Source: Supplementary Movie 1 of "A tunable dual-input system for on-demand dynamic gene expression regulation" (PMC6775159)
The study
The authors engineer mouse embryonic stem cells so that doxycycline (Doxy) switches on transcription of a gene and trimethoprim (TMP) stabilises its protein, which carries a destabilising domain (DD). They test computer-run feedback control of protein level in a microfluidic chip under a microscope.

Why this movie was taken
It tests control through transcription alone. EF1a-rtTA_TRE3G-DDmCherry cells were induced overnight with Doxy and TMP. After a 120 min calibration in both drugs, the controller takes over at time 0: Doxy medium (1000 ng/mL) when fluorescence is below the reference, TMP medium (100 nM) when above. The reference is 50% of the calibration mean. Top left: greyscale cell image (apparently transmitted light); top right: fluorescence, presumably the DDmCherry signal, with clock. Middle plot: normalised cell fluorescence (red) and reference (blue). Bottom plot: Doxy input (black). Sampling every 60 min, from -120 to 1260 min; no scale bar.

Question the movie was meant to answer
How does DDmCherry fluorescence behave relative to the set-point when only Doxy is used as the control input?

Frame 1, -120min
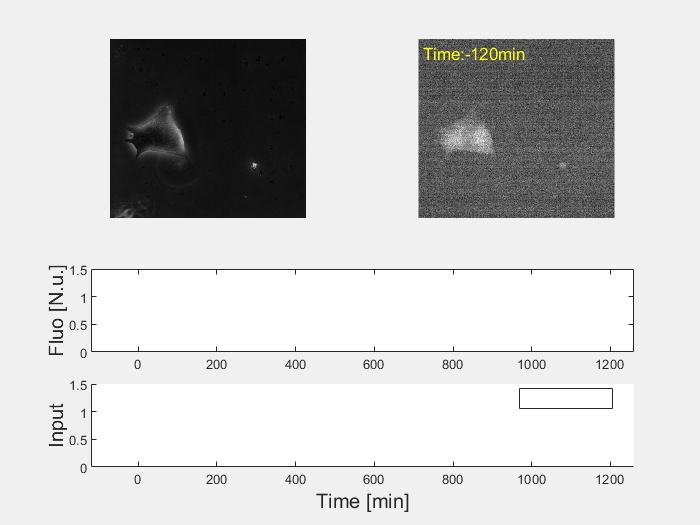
These mouse embryonic stem cells carry a two-step switch. The EF1a promoter drives constant production of rtTA, which with Doxy bound activates the TRE3G promoter and transcribes DDmCherry. The destabilising domain normally sends the new protein to the proteasome, and TMP binding stabilises the fold and spares it (PMC6804886). Fluorescence therefore reports the balance of synthesis and maturation against degradation and dilution by growth.

The experiment asks whether transcription alone can steer that balance to half the calibration level. Stopping Doxy does not remove existing mRNA or protein, and since TMP is supplied in the off phase, surviving DDmCherry should clear slowly. I would expect a lag and possibly overshoot. The two media are described as Doxy alone and TMP alone, so a return to Doxy would restart transcription while withdrawing the drug that protects the product.

At -120 min the cells are in the induced state, after a night in both drugs. A small, spread, attached cluster with pointed adhesive edges carries DDmCherry signal above background. Two brighter patches probably mark thicker regions or separate cells; individual boundaries are not resolved. The isolated bright speck is probably debris or a dead cell. Calibration is only starting, so both plots are empty and no set-point exists yet.

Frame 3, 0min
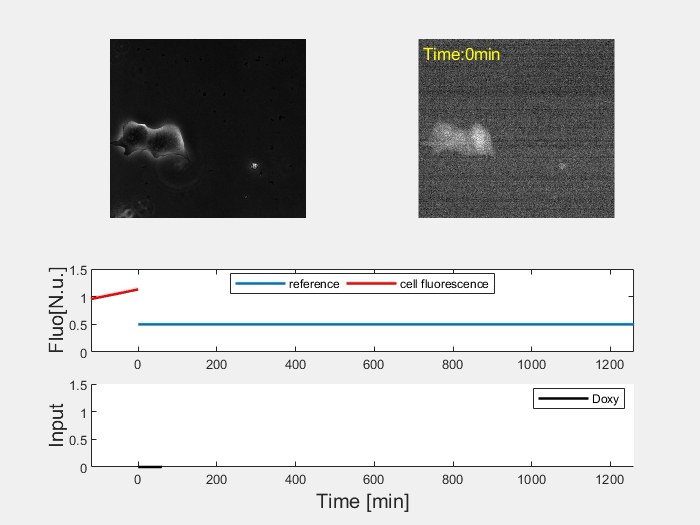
The cells finish calibration with a rising DDmCherry reading, from about 0.98 to 1.13 over two hours in both drugs, so the overnight induction may not have left them at a steady state. Synthesis of stabilised protein may still outpace degradation and dilution, but the displayed signal summed over all the cells changes by no more than about 10%, so growth of the pool is not established. Cell shape could contribute: by 0 min the spread cluster has drawn in its upper edge and become two domed lobes joined at a waist, and thicker cells put more fluorophore under each pixel. The lobes support the idea of at least two cells, one brighter than the other, though I cannot tell whether a division occurred.

The set-point is now 0.5, less than half the current level, so the controller chooses no Doxy for the first hour and the cells should get TMP alone. No response can be seen yet. They enter this off phase with a substantial protein pool, probably existing DDmCherry mRNA, and TMP protecting what they make, so decline will probably be delayed.

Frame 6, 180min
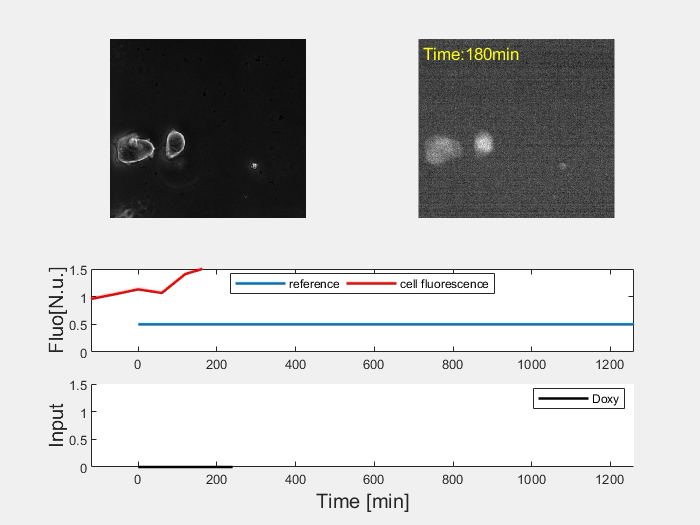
The cells keep their DDmCherry through three hours without Doxy and concentrate it as they round up. After a small dip to about 1.08 at 60 min, normalised fluorescence jumps to about 1.4 at 120 min and passes 1.5, the plot's limit, by 180 min. The controller holds Doxy at zero throughout.

The spread cluster retracts over the same two hours and separates into a larger, dimmer body and a small, brighter one. Its outline shrinks by about a fifth between 60 and 180 min, while the displayed signal summed over the cells rises by only a few percent. Thicker cells holding the same protein under fewer pixels therefore explain the jump better than a burst of synthesis. Leftover mRNA, residual Doxy-bound rtTA and maturing mCherry may still feed the pool that TMP protects, but they are not needed to account for it.

At 120 min the brighter part is a round ball, a larger body and a small granular piece, and at 180 min one compact oval. Daughters of a division re-adhering, or blebbing under stress, would both fit; hourly sampling cannot separate them.

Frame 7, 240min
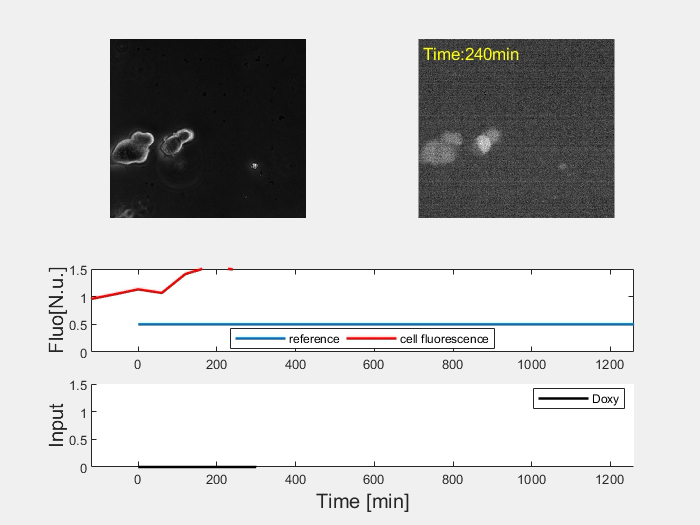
The cells may have passed their most rounded state, and the DDmCherry reading its peak: normalised fluorescence comes back to about 1.5 at 240 min after going off scale around 180 min, so the size of the drop cannot be read. The cells still hold about three times the set-point after four hours without Doxy, and the controller keeps Doxy off for another hour. Protein loss has not begun to show, because the displayed signal summed over the cells does not fall in this hour, as expected while TMP protects the existing pool.

Shape can account for the dip. Both bodies now carry a rounded, bright-edged lobe, and together they cover roughly 15% more area. The lobes contain DDmCherry, and the one on the brighter cell is dimmer than its main body. They could be large cytoplasmic protrusions or blebs, or neighbouring cells moving out from an overlap. Two-lobed shapes have now come and gone in the brighter part, which weakens the case for a simple division there, though hourly frames cannot exclude one.

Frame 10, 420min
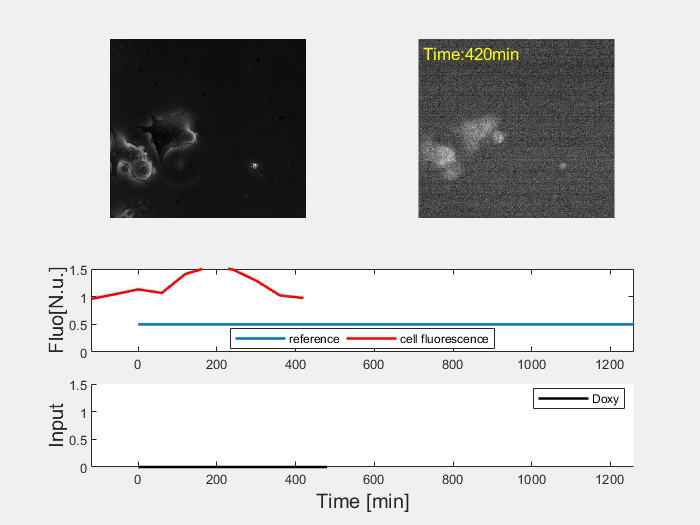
The cells re-spread and thin out their DDmCherry, which brings the reading back to about its calibration level after seven hours without Doxy. Normalised fluorescence falls from about 1.5 to 1.3 and then 1.03 by 360 min, and nearly levels off at 0.98 by 420 min. That is still twice the set-point, so Doxy stays off.

The brighter cell flattens from a compact body into a broad, pointed, attached shape, and its signal becomes wider and dimmer. The cells' outlined area grows by over 40% between 240 and 420 min, while the displayed signal summed over them does not drop. Spreading, with some dilution by growth, can therefore account for the fall of about a third; net loss of protein is not detectable, as expected if TMP keeps it from the proteasome. Slow loss matched by residual synthesis would look the same. Spread cells at -120 min read about the same, which strengthens the case that rounding inflated the peak.

A small round DDmCherry-containing body remains beside the spread cell. Blebs usually retract within minutes, so if it is the earlier lobe, a small rounded cell or fragment is likelier.

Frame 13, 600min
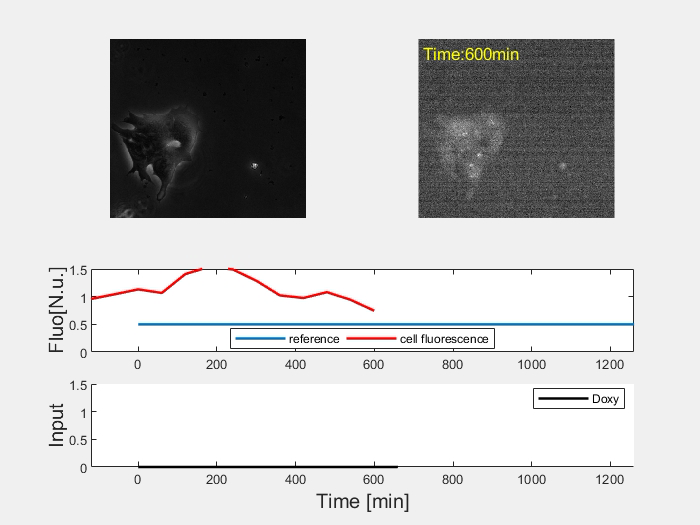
The cells fuse into one spread colony and carry their DDmCherry over a larger area, taking the reading to about 0.75 after ten hours without Doxy. Normalised fluorescence first rises from 0.98 to 1.08 at 480 min, then falls through 0.95. The rise comes as a clump of rounded, bright cells moves fully into view and meets the spread cell, so it need not mean new synthesis.

By 540 min the two groups have joined, and by 600 min they form one flat, pointed colony, as adhesive ES cells tend to do. The colony now covers about 75% more area than the spread cluster at -120 min, yet its summed displayed signal is no lower. The reading below 0.98 therefore shows protein diluted by growth and flattening, not protein destroyed. The drop of about 30% in the last two hours exceeds growth dilution alone, so thinning probably supplies much of it. The several rounded bodies at 480 min favour separate cells over blebs for the earlier lobes.

Bright puncta now stand out against the dimmer cytoplasm. They may be lysosomes, where mCherry fluorescence persists (PMC3931630), or autofluorescence. Doxy stays off because the cells remain above 0.5.

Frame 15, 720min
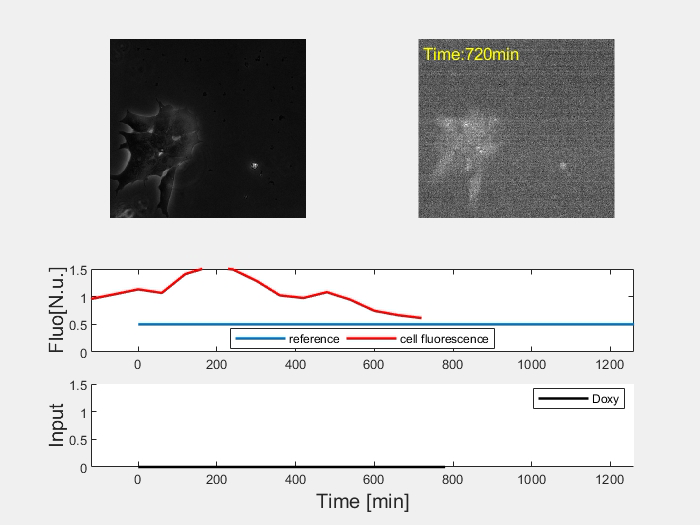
The cells are still diluting their DDmCherry as the colony expands, with little sign of active clearance. Normalised fluorescence falls from about 0.75 to 0.67 and then 0.61, an 18% loss in two hours. The colony's area grows by about 12% in that time, and the displayed signal summed over it falls by only 4 to 10%, within the scatter of the measurement. Mouse ES cells in serum divide about every 11 to 14 h (PMC6541595), so growth alone could dilute the protein by about 11%. Dilution and thinning together could explain the reading, which fits a TMP-protected pool with little new transcription feeding it, although slow turnover is not excluded.

The colony stays flat but keeps remodelling: it draws out long DDmCherry-containing arms, and its edges curve inward between pointed attachments, which suggests contractile tension between adhesion sites.

Some puncta remain as the cytoplasm dims, but this does not settle whether they are lysosomal mCherry or autofluorescence. After twelve hours without Doxy the cells are still above 0.5, so the controller keeps it off; at this rate they would reach the set-point in about two more hours.

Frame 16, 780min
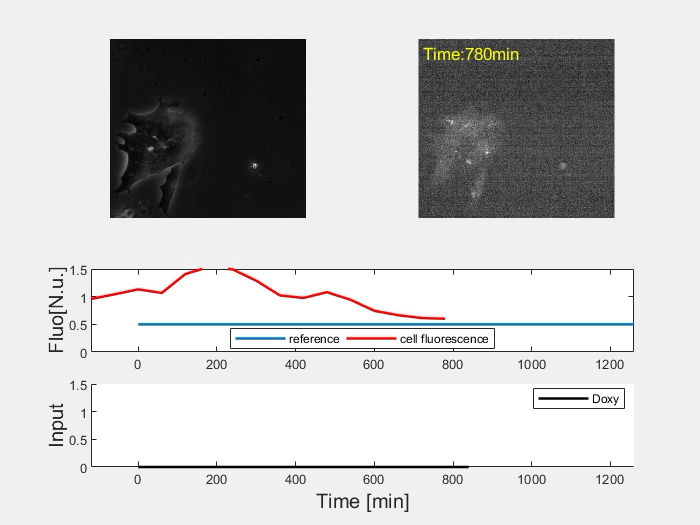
The cells' DDmCherry reading has almost stopped falling: normalised fluorescence goes only from about 0.61 to 0.60, after dropping roughly 10% in each of the two previous hours. Growth with a half-day doubling time should by itself dilute it by 5 to 6% per hour, so something is probably offsetting that or growth has slowed. Candidates are leaky TRE3G transcription whose product TMP stabilises, or a floor of signal that does not turn over. A small change in cell thickness could also do it, and one hourly sample cannot decide; the summed displayed signal is little changed too.

The colony stays flat and keeps its long arms, so no rounding explains the pause. Its diffuse cytoplasmic signal is faint, while several puncta stand out sharply, which fits a persistent lysosomal or autofluorescent component, though sharper focus could contribute.

My estimate of two hours to the set-point now looks too optimistic. The cells remain about 20% above it, so Doxy stays off for another hour.

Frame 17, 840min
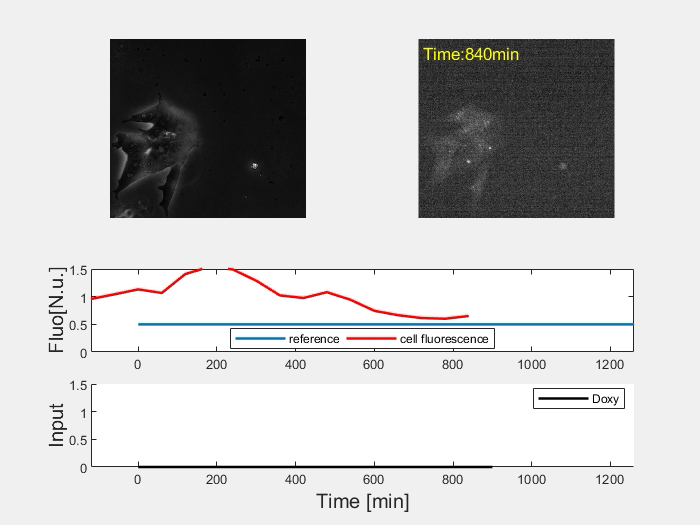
The cells have stopped approaching the set-point: normalised DDmCherry edges up from about 0.60 to 0.65 after fourteen hours without Doxy. One 8% step is small enough to be measurement variation, so it does not show that transcription has resumed. It does extend the pause, and fits a slowly diluted, TMP-protected pool, perhaps topped up by leaky TRE3G expression.

The colony opens internally without shrinking. Gaps between its arms deepen, and the diffuse DDmCherry signal, nearly continuous an hour ago, now resolves into a dome-shaped upper region and separate arms below. Its outlined area changes by only 1 to 3%, so whole-colony compaction is not a good explanation for the rise, although cytoplasm may be thickening within individual parts. The patches may be individual cells, but their borders are not resolved.

Two compact puncta stay prominent while others fade, so not all the punctate signal is a fixed floor, although focus may contribute. The cells remain about 30% above reference, so the controller withholds Doxy for another hour.

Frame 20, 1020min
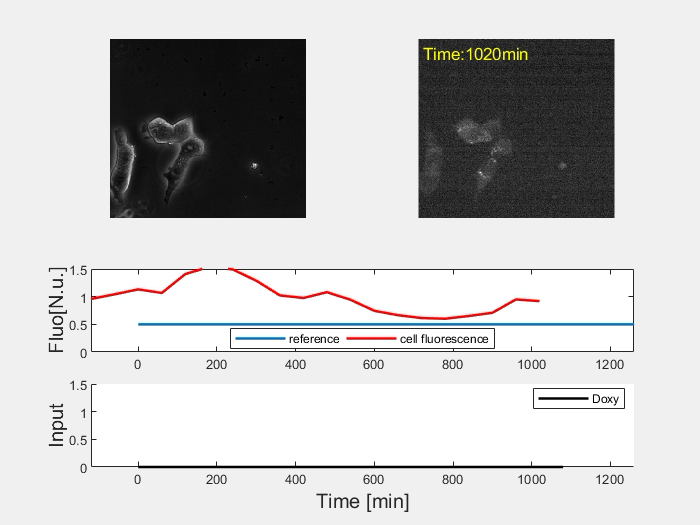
The cells contract and pull the colony apart, which probably explains much of the rise in DDmCherry intensity without Doxy. By 900 min the flat sheet has opened into a separate dim body, an upper domed part and a tail-like lower part. By 960 min thin margins have withdrawn and bright-edged, thicker bodies remain. Normalised fluorescence goes from 0.65 to 0.71, then jumps to 0.95 in the hour of strongest compaction and settles near 0.92 as the upper body rounds further.

The cells' outlined area falls by about a fifth from 840 to 1020 min, while the displayed signal summed over them does not rise. That argues against new synthesis, and a leaky TRE3G promoter would add protein gradually, not raise the reading by a third in an hour. A change in which cells are averaged may add to the jump: the separated body is about a third dimmer per area than the rest and slides partly out of view, so dropping it would lift the mean.

Puncta become more numerous and cluster where the bodies meet and in the tail, as compaction crowding vesicles together would produce. The controller cannot tell thickness from protein content, so it keeps Doxy off with cells at nearly twice the set-point.

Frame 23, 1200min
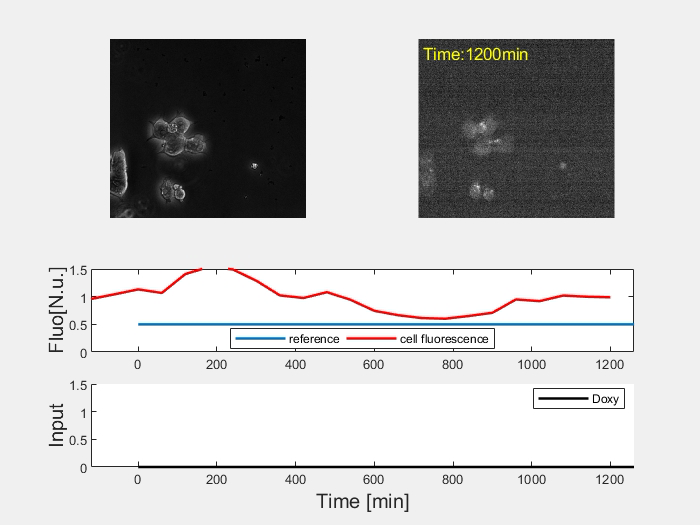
The cells round up further, and some have probably divided while others may be dying. The tail-like part detaches by 1080 min as a spindle-shaped cell, and by 1140 min an oval granular cell and a small bright ball lie in its place. The ball carries small bubble-like blebs and keeps them at 1200 min, so a dying cell or fragment is at least as likely there as a daughter. The upper group stays in contact: it has three lobes at 1140 min and four at 1200 min, after its oval body becomes two. A fine straight line already crosses that oval at 1140 min, as a new boundary between daughters or a chromosome plate would, which makes division the better reading there. The dim separated body remains at the edge of view.

Division shares DDmCherry between daughters without itself lowering its concentration, which fits the plateau: normalised fluorescence rises from 0.92 to 1.02, then stays near 0.99. Rounded cells read above 1.5 at 180 min and about 1.0 now, but they now cover much more area, so the lower reading fits the same protein diluted into more cell mass.

Twenty hours without Doxy leave measured fluorescence at twice the set-point, never having reached it. Doxy stays off for the final hour, because transcriptional control offers no way to remove TMP-protected protein faster.

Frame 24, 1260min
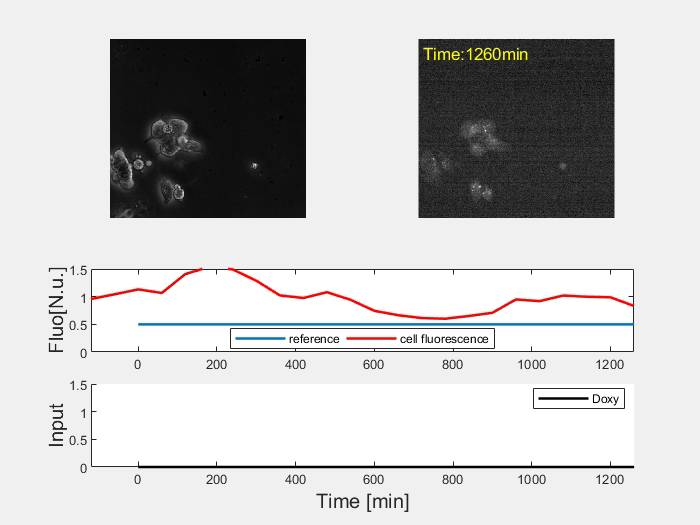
The cells stay gathered and compact, so the last drop in DDmCherry, from about 0.99 to 0.84 in one hour, is not explained by flattening. The upper group keeps its four lobes, one now drawn into a tapered arm, and its outline shrinks by about 15% while its displayed signal per area does not fall. Growth dilution could remove only 5 to 6%. The dim body that separated from the colony moves further back into view; it is only about 60% as bright per area as the upper group, so counting more of it would lower the average.

Some cells are probably dying. A round, granular ball with bubble-like blebs has appeared beside the dim body, another bright round piece sits on the upper group, and the blebbed ball in the lower pair persists beside its flatter, darker neighbour. Apoptotic cells typically look like this, but no death marker is present, and a rounded mitotic cell would not usually shed such vesicles.

After 21 hours without Doxy, fluorescence ends about 70% above the set-point; its closest approach was 0.60 at 780 min. Transcriptional control failed here probably because stopping synthesis cannot actively remove TMP-protected protein, leaving mainly dilution, while leak, persistent signal, shape changes and cells crossing the edge of view also moved the reading.

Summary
Constitutive rtTA binds Doxy and drives TRE3G transcription of DDmCherry, while TMP spares the destabilising domain from the proteasome. The cells entered control at 0 min with a rising reading (0.98 to 1.13). They never fell below the 0.5 set-point, so the controller withheld Doxy for all 21 hours and, by design, should have supplied TMP. Normalised fluorescence first rose past 1.5 by about 180 min as the cells rounded and shrank in outline by a fifth, with almost no change in their summed signal. From 240 min the cells re-spread and fluorescence fell to about 1.0 by 420 min, 0.75 by 600 min and a minimum of 0.60 at 780 min. Over 0 to 780 min the cells' area roughly doubled while the summed displayed signal did not fall, so dilution by growth and spreading explains the decline better than protein destruction. The colony then contracted and split into rounded bodies, some probably dividing and a few probably dying, and the reading rebounded to about 1.0 between 1080 and 1200 min. It ended near 0.84 with the main group still compact and a dimmer body moving back into view.

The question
With only Doxy as the control input, DDmCherry stayed above the set-point throughout: it overshot, declined slowly to 0.60, then rebounded and finished about 70% too high. The plots at 240, 780 and 1260 min show this. The movie answers clearly that regulation failed in this run. It answers only partly why. Persistence of TMP-protected protein is the likeliest cause, and the authors' companion run without TMP (Supplementary Movie 4) supports it: there the reading crosses 0.5 by 300 min after Doxy is withdrawn, and the summed signal falls by about half. That run used different microscope settings and other cells, so the comparison is not exact. Shape changes, leaky transcription and changing cells in view confound the readout here. Because Doxy was never switched back on, the movie does not test how well Doxy raises expression towards the set-point. It is one field with few cells.

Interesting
First, fluorescence tracks cell shape: it rises with rounding (120–180 and 900–960 min) and falls with spreading (240–780 min), while the summed signal stays nearly level. Mean intensity therefore reports thickness as well as protein, misleading the controller. I am fairly confident of this, although the display scale varies between frames and had to be referred to camera noise or a fixed speck. Raw integrated fluorescence, or a constitutive second fluorophore as a ratio, would test it.

Second, the cells switch collectively between spread colonies and rounded bodies, and blebbed round balls appear late. Contractility, division or stress from medium flow or drugs could drive this; I am unsure which. Imaging every few minutes with nuclear and death markers, with drug-free flow and myosin-inhibited controls, would separate them.

Third, puncta stand out as diffuse signal fades (720–840 min) and remain at 1260 min. They could be mCherry persisting in lysosomes, as known from other work (PMC3931630), aggregates or autofluorescence, setting a floor that transcription cannot control. I have low confidence in any one identity. A lysosomal dye, uninduced and parental cells, and lysosomal inhibition would distinguish them.

